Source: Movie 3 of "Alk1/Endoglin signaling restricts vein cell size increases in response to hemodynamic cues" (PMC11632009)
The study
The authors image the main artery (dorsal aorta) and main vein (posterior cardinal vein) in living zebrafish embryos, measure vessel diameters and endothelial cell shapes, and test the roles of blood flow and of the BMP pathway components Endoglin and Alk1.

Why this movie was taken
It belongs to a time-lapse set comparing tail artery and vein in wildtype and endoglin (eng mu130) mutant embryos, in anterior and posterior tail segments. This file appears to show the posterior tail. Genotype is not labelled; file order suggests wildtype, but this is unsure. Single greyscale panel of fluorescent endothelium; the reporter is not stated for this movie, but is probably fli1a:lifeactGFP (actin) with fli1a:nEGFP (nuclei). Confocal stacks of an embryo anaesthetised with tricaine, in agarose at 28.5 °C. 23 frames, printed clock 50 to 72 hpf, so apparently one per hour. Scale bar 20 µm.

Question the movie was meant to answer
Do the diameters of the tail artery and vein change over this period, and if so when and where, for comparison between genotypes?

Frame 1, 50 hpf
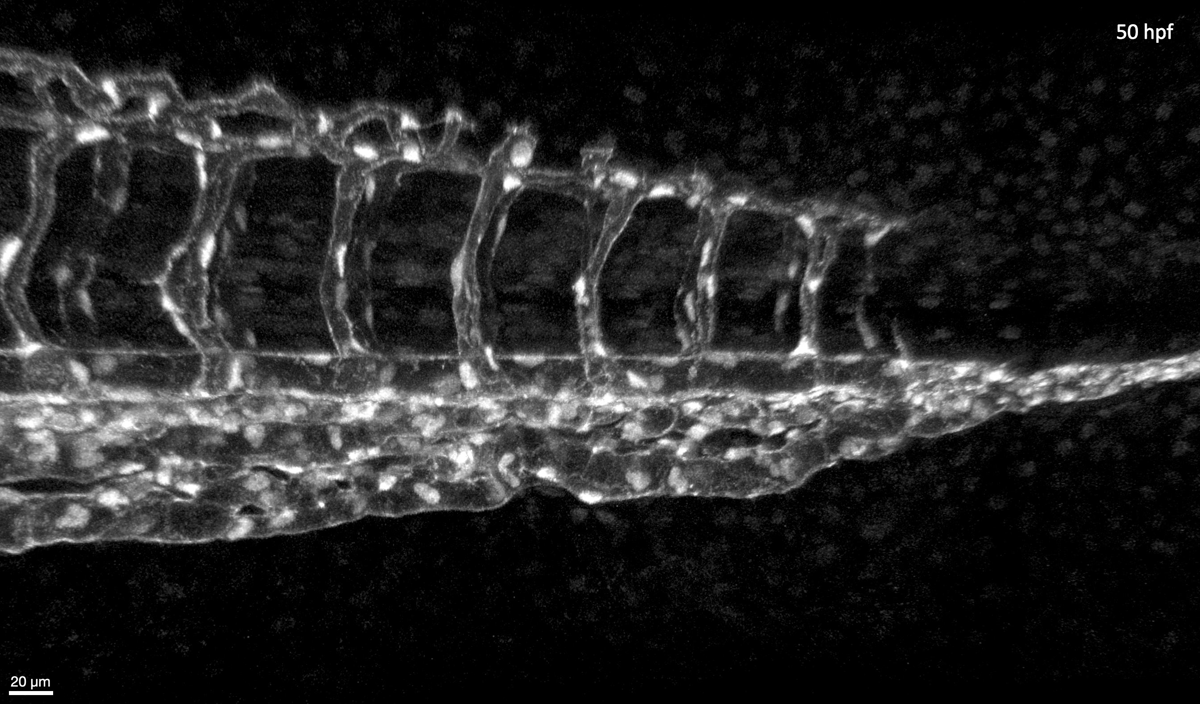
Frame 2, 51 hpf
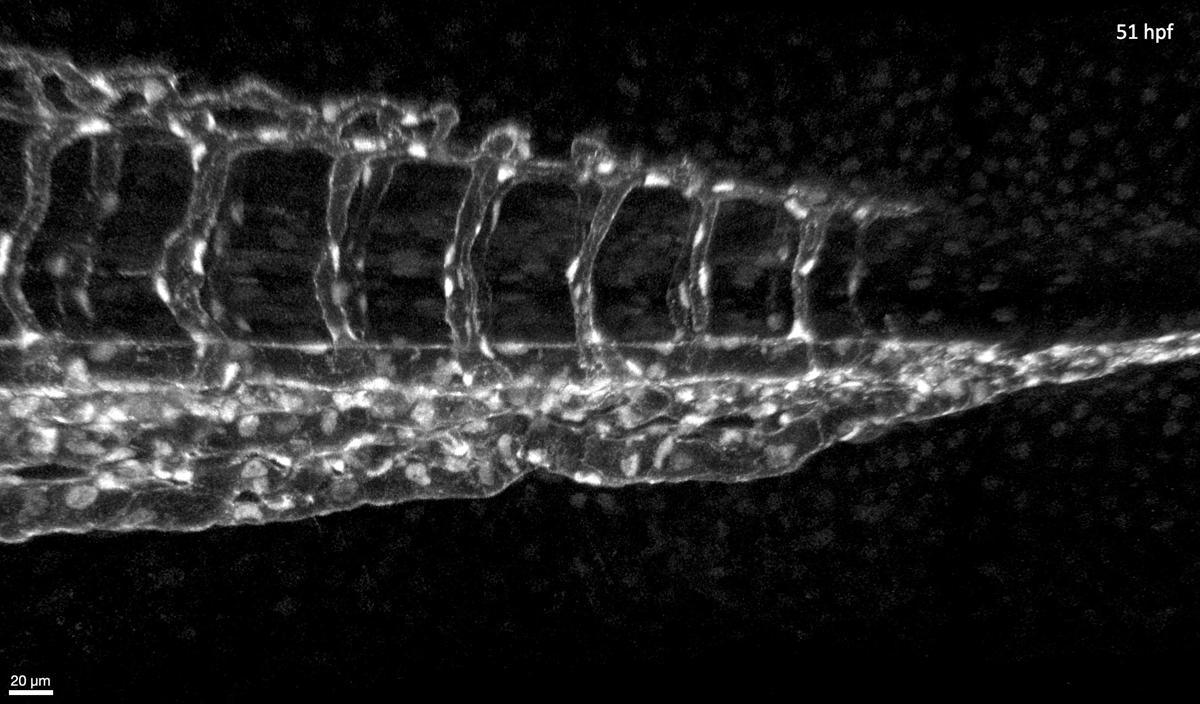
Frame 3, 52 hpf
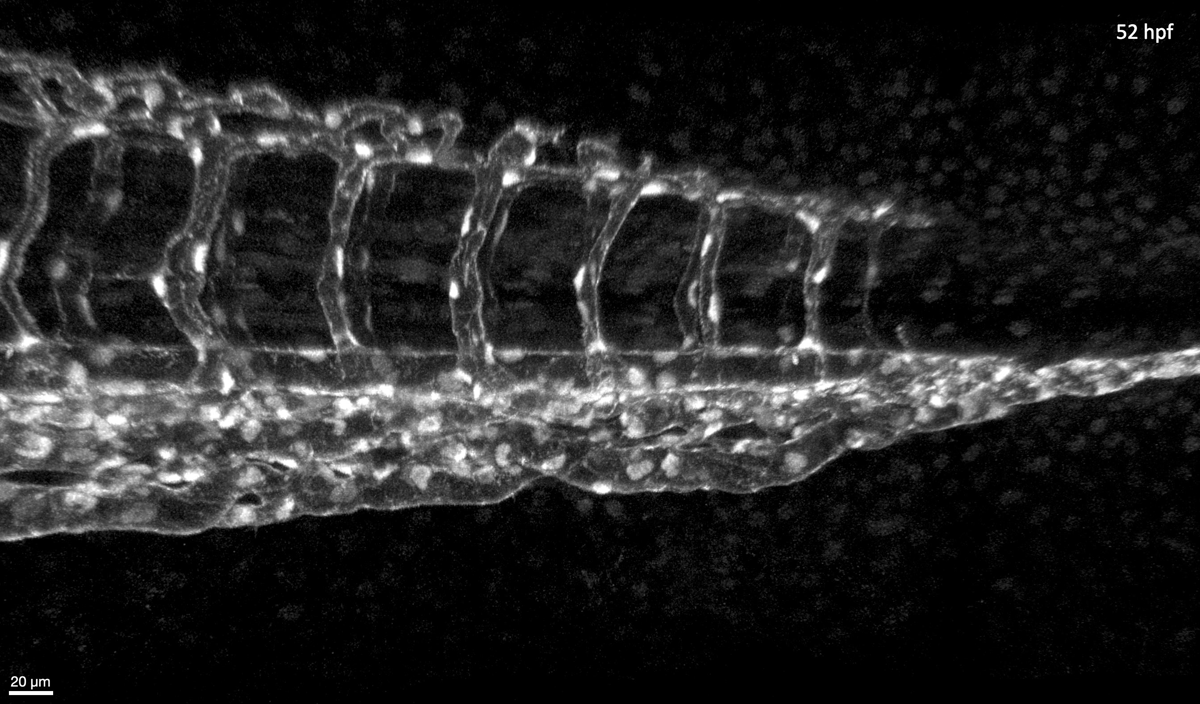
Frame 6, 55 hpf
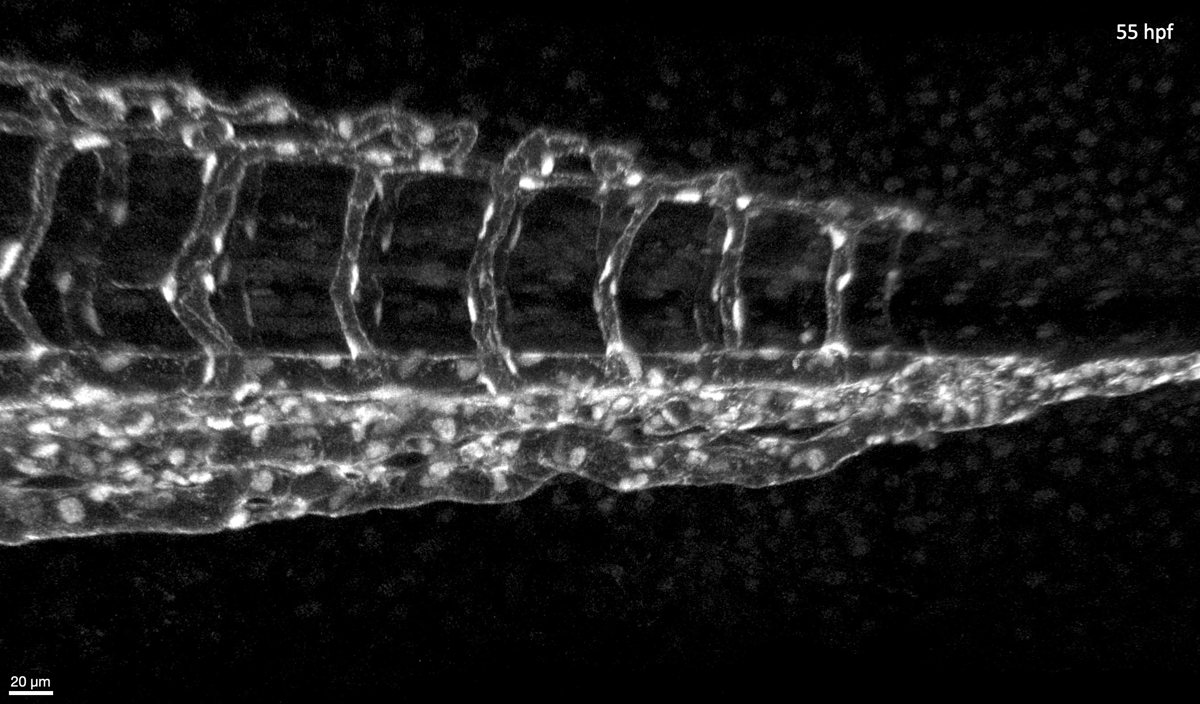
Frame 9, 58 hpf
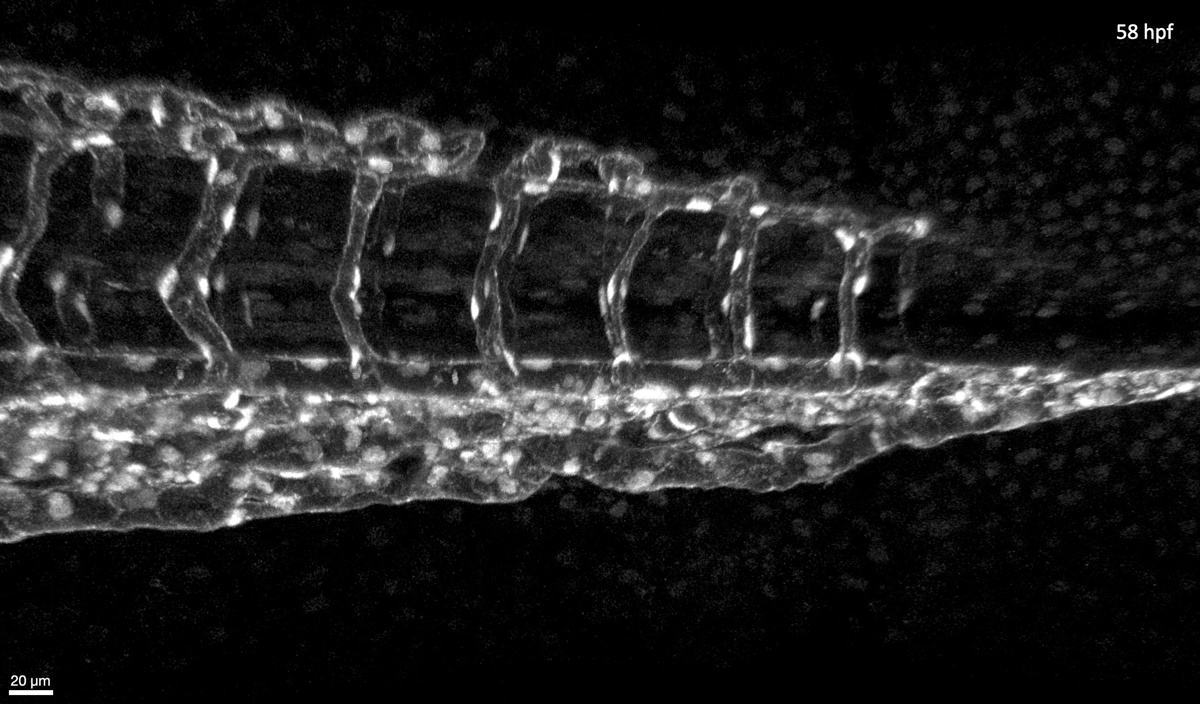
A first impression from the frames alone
Projected vessel wall falls more than tail elongation explains. Seen: depth from arterial roof to venous floor falls from about 72 to 47 µm, and the artery outside the anterior edge from about 15-17 to 8-10 µm, while intersegmental spacing grows only about 11%. Inference: if the vessels stay roughly round, width times length falls by about a quarter to over a third, so simple stretch at constant wall area does not fit. Endothelial cells would have to lose surface area, thicken, overlap more or leave, or the vessels would have to flatten so that they widen out of plane. This turns a diameter change into a question of where the endothelial surface goes. Tissue squeezing from outside is another option.

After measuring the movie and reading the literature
Tail artery narrows more than stretching explains
In one presumed normal zebrafish tail the main artery and the vessel bundle narrow by a third or more over 22 hours while the tail lengthens by only about 13 to 20%, so stretching alone does not fit; other work shows that artery cells at this stage elongate and, in most embryos, lose some surface area, but the cause was not tested here.

First, what could not be done: the movies are projections, so cross-section shape, single-cell area and a full cell count were not measured. Where the wall surface goes is therefore untested here.

What is seen, in one embryo. Between 50 and 72 hpf the bundle from arterial roof to venous floor goes from 73.6 to 48.6 µm and the artery from 16.4 to 9.5 µm, mostly after 60 hpf. The tail lengthens about 13% overall, or about 21% in the middle stretch. A tube stretched at constant wall area would narrow by 12-17%; the middle and posterior artery narrow by 45% or more. The anterior third narrows only 12%, which stretch could explain, though detection is weakest there.

It is not the tail rolling: roof-to-dorsal-vessel distance stays at 92-93 µm and the vertical scale changes at most 6%. It is not dimming: the presumed mutant movies also dim, yet the artery widens in 2 of 2. In the one other presumed wildtype movie the bundle narrows beyond stretch, but the artery is ambiguous: its last frame is low and the five before it nearly fit stretch. Genotypes are inferred, not labelled.

The diameter fall is the source paper's own result: Fig. 5c, n = 4 movies, artery about 19 to 12.5 µm and vein about 20 to 15.5 µm. The balance against length is not drawn up in what I could read. Its other data point to cell loss: cell area in the tail artery is unchanged and numbers fall. The nearest paper, PMC11392406, finds 3D lumen area down 37-71% in all wildtype aortas, cells elongated, and median cell area down in 5 of 7 but up in 2 of 7. A round artery narrowing as here would lose 66% of lumen area; flattening at constant wall area would lose about a third. Flattening is thus probably a contributor at most, but this rests on the trunk aorta.

Two arterial-roof nuclei go diffuse and reappear as pairs, at frames 11-12 and 15-17, most simply read as divisions. Two events in one movie, unmarked, with the floor unseen, do not give a net cell balance. The combination of more cells and a narrower tube is published for intersegmental vessels.

Verdict: the observation is confirmed for this embryo, and simple stretch does not fit its middle and posterior artery or its bundle, assuming the vessels stay roughly round. Shrinkage, loss, overlap and flattening are not separated. The behaviour is largely known; what remains new is small.

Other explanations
1. Flattening into an oval at constant wall area (about 10-15% as main cause): untestable in a projection. With length +13% it would need an oval about 19 by 9.5 µm, and lumen area would fall only about a third; published 3D losses in the trunk aorta are mostly 56-71%, but that is not the posterior tail. Dorsal flattening of the aorta is documented, so a partial contribution is plausible. 2. Tilt or roll of the tail (under 3%): trunk height is unchanged to within 6%. 3. Dimming or threshold artefact (under 3%): several detectors agree and 2 of 2 presumed mutants imaged alike do not show it for the artery. 4. Stretch alone: does not fit the middle or posterior artery or the bundle; could fit the anterior third and most of the artery record of file 1. 5. Outside tissue squeezing (about 5%): untested; the file 2 trunk lengthens 10% while its artery widens, so lengthening by itself does not dictate narrowing. 6. Prolonged tricaine and mounting lowering flow (about 20% as a contributor): untested for this movie. 0.5 mg/ml for 2 h narrows tail vessels and shrinks their cells; these movies used 168 mg/l throughout. Against it, the presumed mutants dilate under the same conditions and a separate 48 versus 72 hpf comparison also narrows; flow was not measured. 7. Wall thickening or more overlap: untestable at this resolution.

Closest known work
Nearest: PMC11392406 (opened), 3D reconstruction of wildtype and Endoglin-deficient dorsal aorta at 48 and 72 hpf. Same: narrowing, lengthening, reversal without Endoglin, smaller median cell area in 5 of 7 wildtypes. Differs: two time points, short aorta segments, no vein. PMC12848307 (opened): intersegmental vessels narrow from 2 to 4 days while lengthening and gaining cells, through contraction and rearrangement; circumferential actomyosin is also seen in the dorsal aorta and caudal vein plexus. Differs: cell balance only in intersegmental vessels. PMC11632009 (source, opened): the diameters of this experiment. PMC5378338 (opened in part): flow-driven shrinkage of the dorsal caudal vein plexus at 28-35 hpf. PMC8564058 (opened in part): contractility shapes the plexus, mainly around 25-36 hpf. PMC8318303 and PMC6105311 (abstracts only): caudal vein pruning by rearrangement; cell exit from the aorta. LEFT AS NEW: an hourly width-against-length balance for the posterior tail in one embryo, and two apparent arterial divisions during narrowing.

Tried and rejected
Tilt or scale drift: rejected as the main cause. Bleaching or threshold effect: rejected by several detectors and the differing presumed mutant movies. Early floor detectors failed in file 4 by jumping to the vein roof and were replaced (then 38). Floor values in file 2 still flicker before 60 hpf, so its bundle trend is weak. Full count of arterial nuclei abandoned: floor nuclei merge with plexus nuclei; the two divisions are therefore not a net cell balance. Division counts in the other movies were not made. Cross-section measurement is impossible from projections.

